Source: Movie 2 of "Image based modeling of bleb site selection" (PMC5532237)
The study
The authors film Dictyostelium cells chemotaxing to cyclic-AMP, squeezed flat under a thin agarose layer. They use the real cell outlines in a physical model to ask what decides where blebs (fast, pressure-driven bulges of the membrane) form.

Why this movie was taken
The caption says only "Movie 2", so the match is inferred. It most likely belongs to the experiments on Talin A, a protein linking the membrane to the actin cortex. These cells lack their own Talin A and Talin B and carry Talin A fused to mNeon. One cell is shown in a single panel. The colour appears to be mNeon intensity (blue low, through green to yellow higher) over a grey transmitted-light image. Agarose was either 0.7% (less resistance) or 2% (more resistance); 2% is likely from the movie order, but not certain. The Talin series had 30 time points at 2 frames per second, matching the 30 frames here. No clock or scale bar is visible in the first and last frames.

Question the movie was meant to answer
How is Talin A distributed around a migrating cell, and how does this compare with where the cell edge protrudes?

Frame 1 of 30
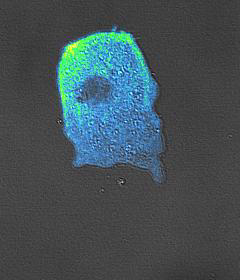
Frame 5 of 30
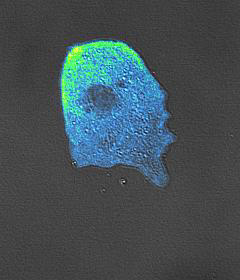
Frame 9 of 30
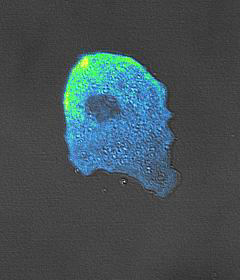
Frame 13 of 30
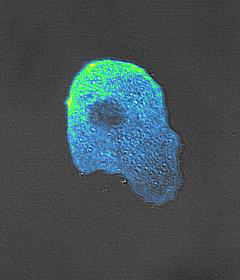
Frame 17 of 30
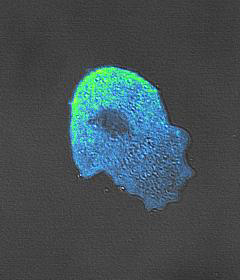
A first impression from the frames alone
A side-to-side Talin A imbalance precedes the turn and weakens as the turn completes. Seen: in the first frames Talin A runs far forward along the opposite flank and fills the cytoplasm on that side, while the bulging flank has only a thin line confined near the rear. The cell then swings toward the Talin A-poorer flank. By frames 21-24 Talin A reaches the bulge base and both flanks are lined more equally. Inference: unequal linker, or unequal contraction that Talin A reports, could steer a blebbing cell by making one side easier to detach. This adds a steering role to the rear-front pattern in the notes. Alternatives are a turn dictated by the cyclic-AMP gradient with Talin A following, or a pre-existing shape difference. One cell cannot set the order of cause.

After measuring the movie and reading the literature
Lopsided Talin cap, but no clear turn follows
In one crawling amoeba a rear protein looked lopsided before an apparent turn, but the cell as a whole kept nearly the same course while mainly its outline swung round, and the lopsidedness did not fade.

What is missing comes first. Steering needs many cells and a moved cAMP source; there is one cell. The timing test that could be run gives no consistent support.

The first reader saw Talin A heavier on the left flank, a swing to the right, then evening-out. Only the first part is confirmed, in 1 of 1 cell. Taking straight down as front, the left edge is brighter by 0.30 in frames 1-5. It does not fade lastingly: 0.27 in frames 20-24, 0.31 at the end, although another edge statistic dips to 0.14 at frame 19.

No sustained turn of the centroid is measurable: it heads 27.4 degrees right of vertical in the first half and 26.4 in the second. The uncertainty, about 15 degrees either way, leaves room for a small turn, and the first step heads 36 degrees. New area is gained to the right from the start. The outline does swing: its long axis goes from 17 to 62 degrees as the cell rounds up. Seen from the centroid, the direction opposite the brightest Talin stays at 29-31 degrees. Other references are less tidy: the intensity dipole drifts 27 to 36 degrees, and nuclear heading moves from 34 to 21. Around the travel direction the flanks are close to equal, averaging -0.01 to 0.07 across two statistics.

One result favoured steering. Imbalance correlated with heading change 3 frames later (r=0.51). With separate time windows and a null that keeps autocorrelation, none of 16 versions passed, and centroid and nucleus gave opposite signs.

The best account is an ordinary rear Talin cap seen at a tilt in a cell whose outline changes shape. That the later equal lining reflects a new symmetry line is inference. Cause and mechanism are untested. A turn finishing at or before the first frames is possible.

Movie 1 does not repeat the claim: 0 of 1. Its imbalance appears as the bent tail straightens, with little change of course. It also weakens my side idea that Talin marks motion better than shape, because there the Talin pole swings with the axis. Clipping of its dim front limits both points.

The paper identifies this cell as the left one in Fig. 4b1. Fig. 4b2 already shows the tilted cap, and the text reports the rear gradient and low-Talin blebbing but not imbalance or turning. Posterior talin A is established. What remains is a negative finding from one cell.

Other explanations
The rivals can overlap.
1. Talin imbalance steers the cell (first reader). For: newly gained area lies on the Talin-poor side, as the paper's inverse relation would give; r=0.51 at 3 frames. Against: stricter tests p 0.09-0.82 with opposite signs for centroid and nucleus; no sustained turn; no weakening; Movie 1 does not repeat it. Perturbation is missing. About 0.07.
2. A turn by cAMP or earlier shape was under way or done by f1-3, with Talin already realigned. For: first step 36 deg, gained area 47 deg, shape axis 17 deg. Against: not filmed, gradient direction unmarked. About 0.25.
3. Thickness, focus or nucleus position makes the left side look brighter. For: no volume marker, false-coloured overlay. Against: bright rim shares the asymmetry. About 0.1 as main cause.
4. Dimming or display scaling makes it seem to weaken. For: proxy falls about 13%. Against: the ratio recovers to 0.31. About 0.05.

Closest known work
Nearest: PMC5532237 (source, opened). Same cell, same rear cap and low-Talin protrusion; it lacks a left-right or turn analysis. What is left as new is only a negative: in this one cell the tilt does not measurably precede a sustained turn.
PMC6449030 (opened, passages): talin A marks the posterior cortex with myosin II and prefers stretched actin; a known basis for the cap. No flank-before-turn test in the passages found.
PMC2994655 (opened, passages): lower membrane-cortex attachment gives more blebs and less directional persistence in zebrafish; whole-cell perturbation, not one flank.
PMC12699424 (opened, abstract only): talA null cells make fewer, smaller blebs in confinement, which complicates simple steering by low Talin.
PMC8595366 (opened, passages): in HL60 cells a strong myosin II rear resists reorientation; an ezrin inhibitor had no significant effect. Different cell, and reversal rather than steering.

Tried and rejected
Arc-length extent of the rim: outline lies outside the bright cortex, reads near zero where a rim is obvious; replaced by angular extent. Low-threshold Movie 1 masks: dipole unstable from background and a neighbour. First lag test with overlapping headings and circular shifts: too lenient for an autocorrelated 30-frame series; replaced by a check. My earlier idea that Talin tracks motion better than shape: failed in Movie 1 and downgraded. Searches on linker imbalance before turning found no direct report; coverage is open titles and abstracts only.

